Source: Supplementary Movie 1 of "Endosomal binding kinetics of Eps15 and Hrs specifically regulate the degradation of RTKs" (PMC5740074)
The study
The authors use live confocal imaging, photobleaching and biochemistry in M1 human fibroblasts to study how Eps15 and Hrs bind to endosomes when cells are stimulated with the growth factors EGF or PDGF. The cells express invariant chain (Ii) from an inducible promoter, which enlarges endosomes so that single ones can be analysed.

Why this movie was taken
To follow fluorescent EGF added to live cells during imaging. The cells stably carry the Ii construct and are transfected with Eps15-GFP and Hrs-mRFP (the legend says "or", but the panels show both); both proteins can be in the cytosol and on enlarged endosomes. Panels: top left, merge (apparently Eps15 green, Hrs red, EGF blue); top right, Eps15-GFP; bottom left, Hrs-mRFP; bottom right, EGF-Alexa-647. Single channels are grey. Insets magnify the boxed area. The printed clock runs 00:00 to 10:00 min:sec over 41 frames, about 15 s apart if evenly spaced. The exact moment of EGF addition is not stated. Scale bar 10 µm.

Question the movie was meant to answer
Where is labelled EGF seen over time, and how does its position compare with Eps15-GFP and Hrs-mRFP?

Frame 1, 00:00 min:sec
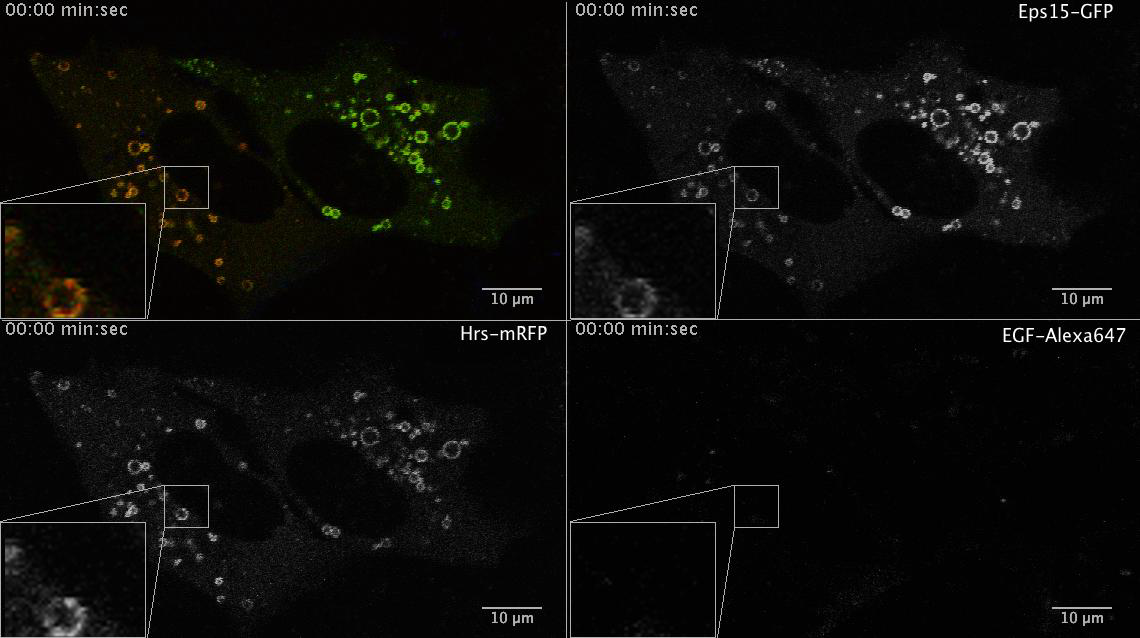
Two neighbouring fibroblasts are sorting membrane cargo through early endosomes that invariant chain has swollen, so that the limiting membrane of a single organelle resolves as a ring around a dark lumen. From other work, EGF binding activates EGFR, which is ubiquitinated and internalised, largely through clathrin-coated pits where Eps15 acts as an adaptor. On endosomes, Hrs binds PI3P through its FYVE domain and ubiquitinated cargo through its ubiquitin-interacting motif. With STAM, and in association with the short isoform Eps15b, it holds receptors for ESCRT-driven sorting into intraluminal vesicles and degradation. Labelled EGF will show when ligand, presumably receptor-bound, reaches membranes carrying these proteins.

At this point the endosomes are already dressed with both proteins: Eps15-GFP and Hrs-mRFP trace the same rings, including the boxed endosome, above a weaker cytosolic pool that is largely absent from the nuclei. Detectable EGF is therefore not needed for this baseline binding. In other resting cells full-length Eps15 stays largely at the plasma membrane while Eps15b is endosomal (PMC4181756), so overexpression, invariant chain or the isoform used may favour it here. The cells differ in Eps15 signal relative to Hrs, probably because of unequal transfection. EGF-Alexa-647 shows only scattered specks, no endosomal rings, and a trace of haze along the lower cell margins that is barely above background. Little ligand, if any, has been taken up; the haze may be the first EGF arriving, and the specks could be background.

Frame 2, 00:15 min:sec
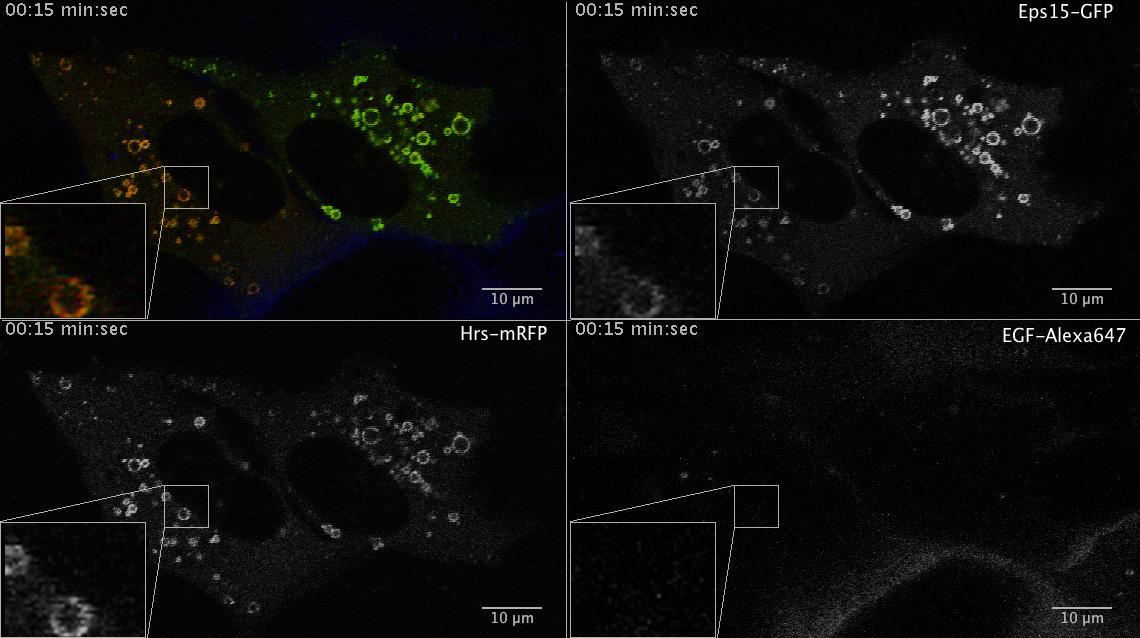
EGF has now reached the cells but has not entered their endosomes. EGF-Alexa-647 appears as a diffuse haze along the lower margins of both fibroblasts and fainter beyond their upper edges, and it stays out of their interiors. It also surrounds a dark, rounded area that is probably an unlabelled neighbouring cell. Such a smooth, broad signal fits free ligand filling the fluid between cells better than a thin line of receptor-bound EGF at the plasma membrane, although some binding may be hidden within it. The ligand was therefore probably added around the start of the clock.

Eps15 and Hrs still coat the same endosomes without a clear gain or loss, and the boxed endosome has no EGF. The endosomes shift only slightly, as they would through ordinary motility. Fifteen seconds is probably too short for receptor binding, coated-pit budding and delivery to endosomes, so the coats seen here still represent the state before EGF cargo arrives.

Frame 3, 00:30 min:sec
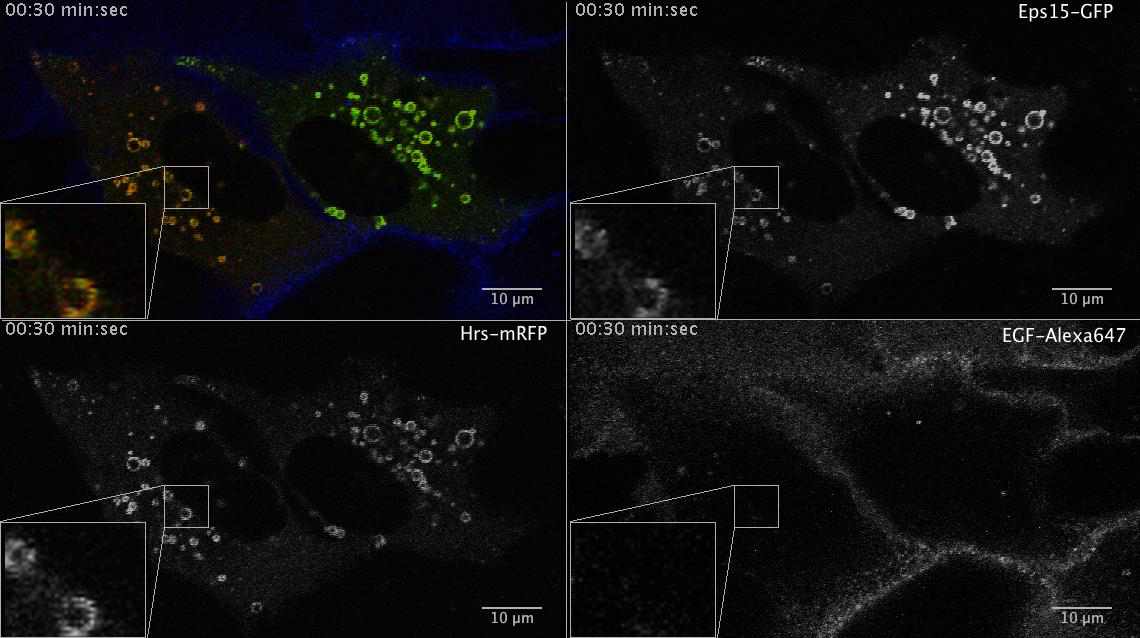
EGF now bathes both fibroblasts, and the ligand is probably starting to collect on their surfaces. In 15 s, EGF-Alexa-647 has spread from the lower margins to fill the cleft between the two cells and outline most of the upper and right edges of the Eps15-rich cell. Arrival this fast fits diffusion and mixing through the medium. Along the lower border and the upper edge the signal is brighter and grainier than the earlier smooth haze, as expected if EGF is binding EGFR at the plasma membrane, although free ligand in narrow gaps could contribute.

The cell interiors still exclude EGF. The few specks inside the Eps15-rich cell lie close to faint ones already present, so they are weak evidence for new uptake. Eps15 and Hrs keep their shared endosomal coats without a clear change, and the boxed endosome remains free of EGF. Any receptor signalling starting at the surface has not yet visibly altered these coats.

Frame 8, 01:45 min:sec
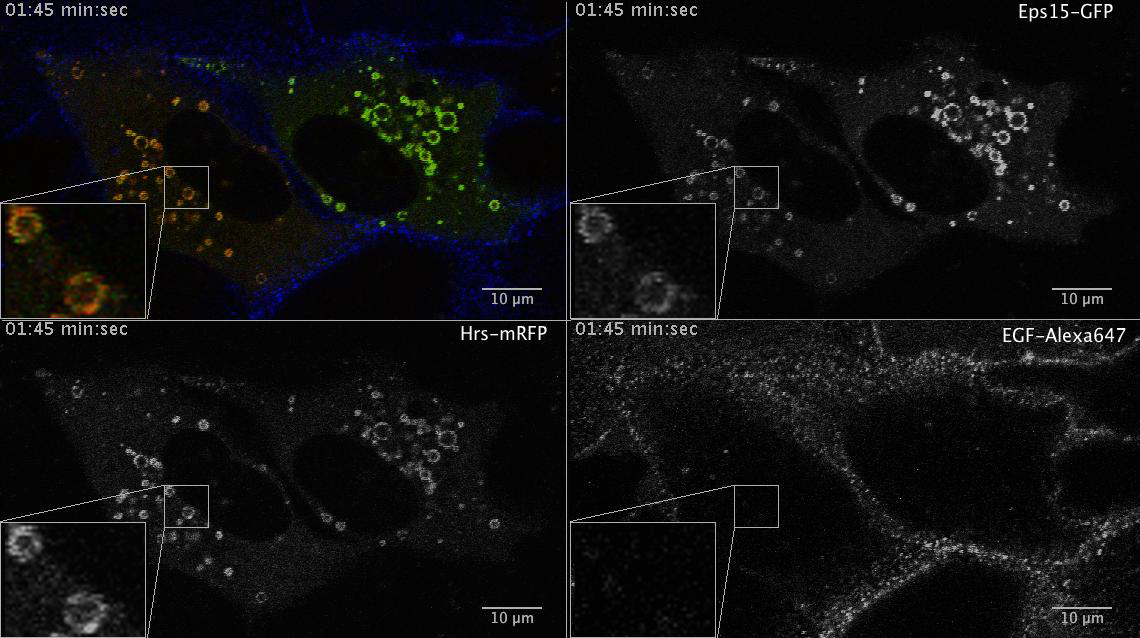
EGF is now gathering on the fibroblast surfaces rather than simply bathing them. Between about 00:45 and 01:45, the smooth EGF-Alexa-647 signal along the cleft and cell borders breaks up into dense bright grains. In the cleft total EGF is still rising, so the haze has not yet cleared; along the lower border it only begins to thin. This strengthens the case for receptor binding: EGF-bound EGFR probably clusters at the plasma membrane, some of it in coated pits or vesicles just beneath. The grains form broad bands, perhaps because the optical section grazes thin, sloping cell edges. Eps15-GFP shows no obvious matching enrichment there, although its bright endosomal pool could mask small amounts at pits.

The deeper cytoplasm remains almost free of EGF, and the boxed endosome has none. Eps15 and Hrs keep their shared, patchy coats while endosomes shift, including a large one moving inward in the Eps15-rich cell. Near that cell's upper edge, a round void about 2 µm wide excludes both proteins and lacks clear EGF. It has been there since 00:00, before the ligand arrived, so it is probably a pre-existing fluid-filled vacuole rather than a macropinosome induced by EGF.

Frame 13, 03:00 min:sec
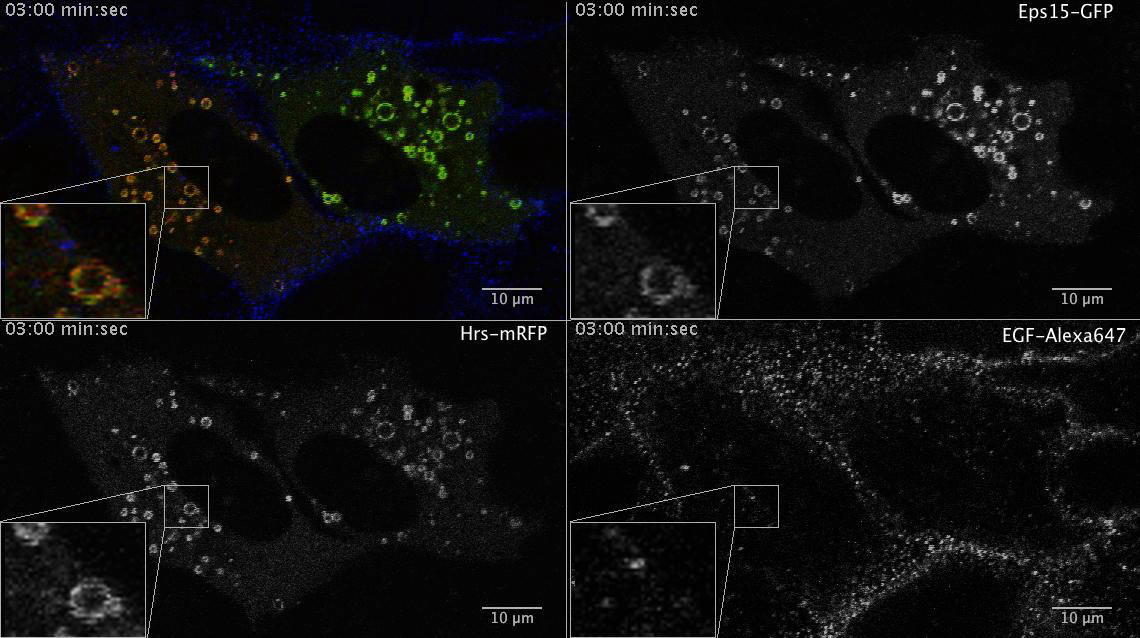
The fibroblasts have probably begun to internalise EGF, but the ligand has not yet reached the enlarged endosomes in bulk. Over these 75 s the remaining EGF-Alexa-647 haze along the cell margins resolves further into separate puncta, and sparse puncta appear deeper in both cells. This fits receptor-bound EGF concentrating in pits and budding into small vesicles, which in other cells takes roughly one to a few minutes. Some interior puncta could still be ligand on the cell surface just above or below the optical section.

In the boxed area, EGF specks recur from 02:00, and at 03:00 a distinct one lies between the two coated endosomes. It has no obvious Eps15 or Hrs, so it may be an incoming carrier that has yet to fuse with an endosome, or is only passing by. One brief speck at the ring's edge at 02:00 does not persist, so docking is not established. Eps15 and Hrs keep their shared coats without a clear gain, as expected if little EGFR cargo has arrived.

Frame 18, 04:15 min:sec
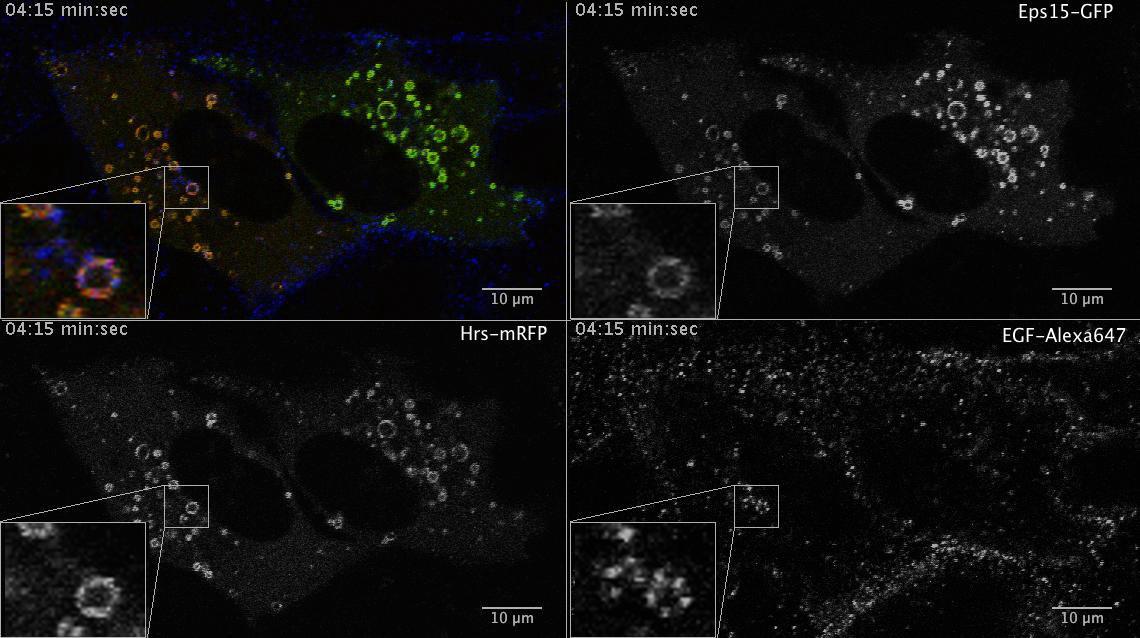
EGF has now reached Eps15- and Hrs-coated endosomes. In the boxed area, an EGF-Alexa-647 patch sits on the ring from 03:15 and stays in the following frames, building up to patches on every side of its rim by 04:15. This persistence makes delivery more convincing than the brief contact at 02:00. The lumen stays comparatively dark, so the ligand is probably still held by EGFR at the limiting membrane rather than released or sorted inward. The patches could be receptor clusters within that membrane, or small carriers docked on it that have not yet fused. More puncta lie just beside the ring without clear coats, consistent with further incoming carriers. A coated endosome above the same cell's nucleus also carries EGF patches from about 03:30.

Surface EGF thins along the cleft and upper margins, as expected from internalisation, although bleaching may contribute. Delivery is uneven: in the Eps15-rich cell, EGF on coated membrane has barely risen above the level elsewhere in the cell, and most coated endosomes still lack obvious EGF. Both coats on the boxed endosome are now about a tenth brighter than just before contact. That small rise is close to frame-to-frame variation and could come from focus, so recruitment is only a possibility.

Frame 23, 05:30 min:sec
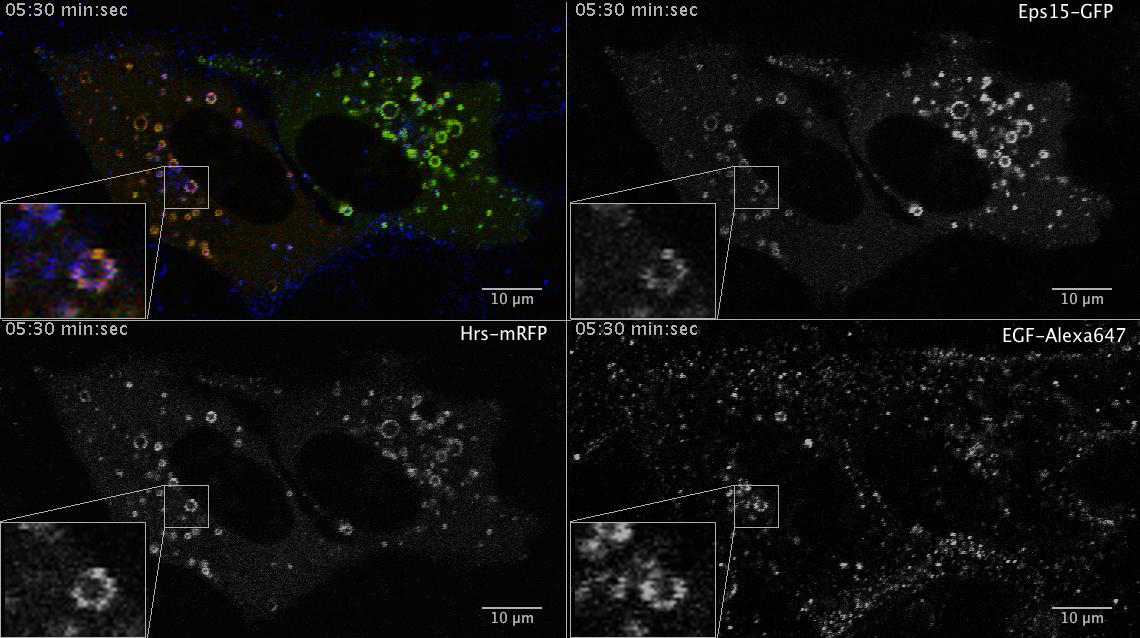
EGF is now spreading around the limiting membrane of coated endosomes, and delivery is clear beyond the boxed one. There, the separate EGF-Alexa-647 patches fluctuate from frame to frame but fill in to a nearly complete ring by 05:30, overlapping the Eps15 and Hrs ring around a still darker lumen. This favours fusion of carriers and spread of EGF-bound EGFR within the membrane over carriers merely docked outside. It gives no sign yet of bulk transfer into the lumen, although small intraluminal vesicles near the rim would not be resolved.

Above the same cell's nucleus, the EGF patches on a second coated endosome join into a ring, clearest from 05:15, and a smaller coated neighbour becomes strongly EGF-filled by 05:00. In the Eps15-rich cell, EGF puncta gather among the coated endosomes, but few form rings, so that cell's endosomes are loading later or less. Surface EGF keeps thinning while the brightest interior puncta grow brighter without a clear fall in number, probably as EGF concentrates in early endosomes. Both coats on the boxed endosome stay patchy but run roughly 10–20% above their level before EGF contact, with no such rise across the cell as a whole. EGF is thus loading onto existing Eps15- and Hrs-bearing membrane, perhaps with modest extra recruitment, though focus or slight swelling could add to the signal.

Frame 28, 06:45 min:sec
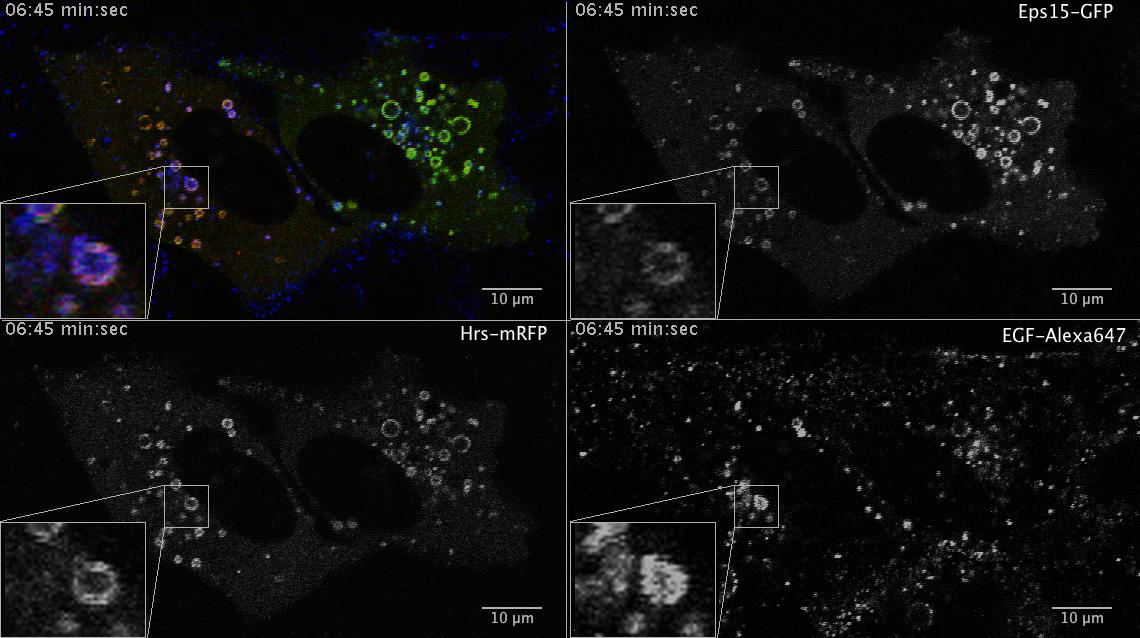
The boxed endosome is still accumulating EGF, and its ligand is no longer confined to a thin rim. EGF-Alexa-647 rises unevenly, with a patchy ring through 06:15, then thickens by 06:45 until only a small dark centre remains, while Eps15 and Hrs still outline an open lumen. EGFR may be starting to move inward into intraluminal vesicles, the step Hrs helps prepare. However, a brighter, blurred rim or carriers above or below the section could look the same, so sorting is not established. Clustered EGF puncta beside the ring probably supply further cargo.

Above the nucleus, the EGF-ringed endosome and its smaller, EGF-rich coated neighbour draw together until they touch, which may be docking; fusion is not visible. In the Eps15-rich cell, EGF gathers more densely among the coated endosomes, and a large ring becomes faintly outlined, so loading there lags rather than fails. Surface EGF keeps declining. On the boxed endosome both coats average about a fifth above their level before EGF arrived, while a large coated endosome in the same cell that holds almost no EGF has lost coat signal. This fits slightly more Eps15 and Hrs where cargo collects, but single endosomes at one focal plane cannot show that EGF is the cause.

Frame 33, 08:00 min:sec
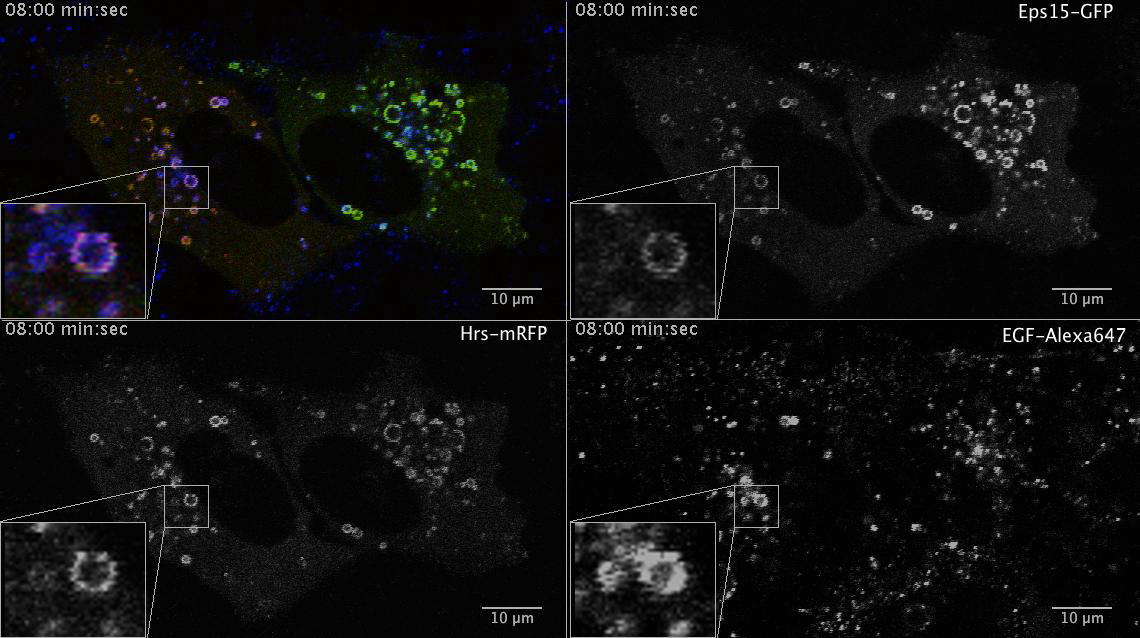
The boxed endosome now holds EGF at its limiting membrane while more ligand clusters against it, so supply continues but inward transfer is still not shown. The filled look at 06:45 did not last: by 07:15 EGF-Alexa-647 again forms an uneven ring around a darker centre, and at 08:00 it overlaps the Eps15 and Hrs rings. A shift in focus or passing carriers explains that reversal better than inward sorting. Beside the ring, EGF puncta gather into compact bodies with little of either coat, only slightly above cytosol and far below the ring. They are probably incoming carriers or small early endosomes, in contact but not visibly fused.

Above the nucleus, the two EGF-bearing endosomes come apart at 07:15, with their centres about 4.5 µm apart, and are touching again by 07:30. They then change orientation yet remain distinct at 08:00, so their contact is reversible tethering or repeated collision rather than fusion so far. The Eps15-rich cell collects more EGF among its coated endosomes, while some coated endosomes in its neighbour remain nearly EGF-free. The boxed coats dip around 07:00–07:15 and recover, so part of their variation is probably focus; their earlier modest gain is not clearly extended.

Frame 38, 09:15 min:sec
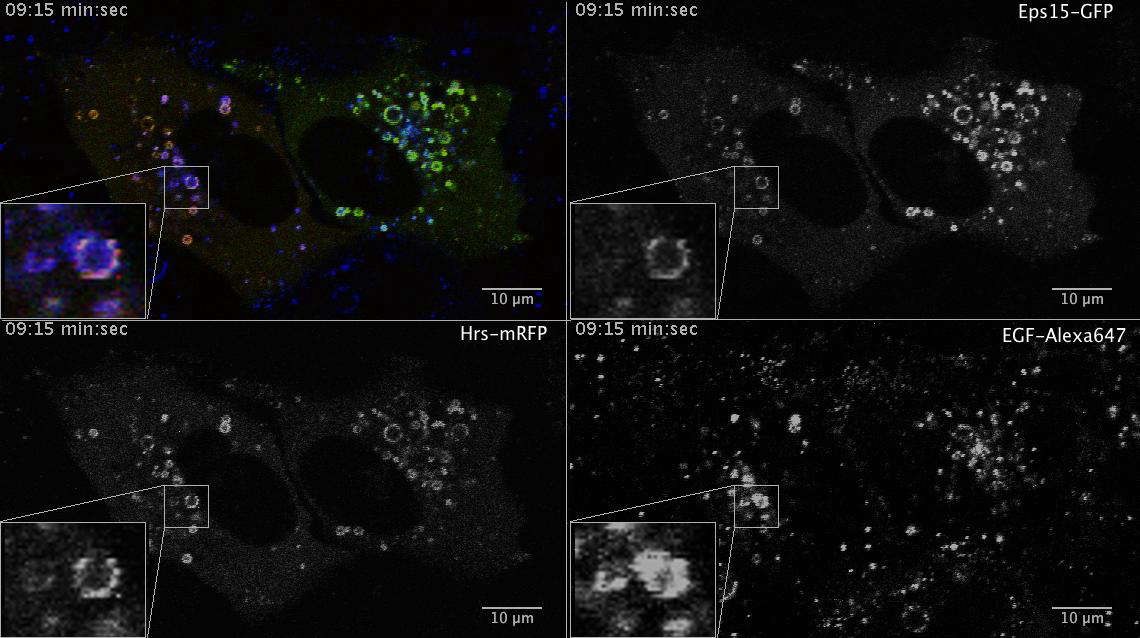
The boxed endosome remains pressed against incoming EGF cargo, and the contact may be tightening toward fusion. The EGF-Alexa-647 cluster that lay beside the ring at 08:00 now overlaps the side facing it. At 09:00 EGF covers most of the profile, and at 09:15 a darker centre partly returns. Eps15 and Hrs still outline an open ring. The coats are patchy, but the side facing the cluster is not consistently the weakest and was already dim before EGF arrived, so the coats give no sign that coat-poor carrier membrane is joining. Carriers above or below the endosome could also give the overlap, and inward sorting is still not established.

Other endosomes show that contact need not lead to fusion. The EGF-bearing pair above the nucleus pivots, still touching, but stays two distinct bodies. In the Eps15-rich cell, two endosomes near the lower edge of its nucleus, touching for about a minute, move apart to about 4 µm between centres by 09:00 and draw partly back by 09:15, still with a gap. Only one carries much EGF throughout, so their contact passed on no visible ligand, which fits reversible tethering or motor-driven movement. EGF remains concentrated among that cell's coated endosomes. The boxed endosome's coats stay modestly above their level before EGF arrived.

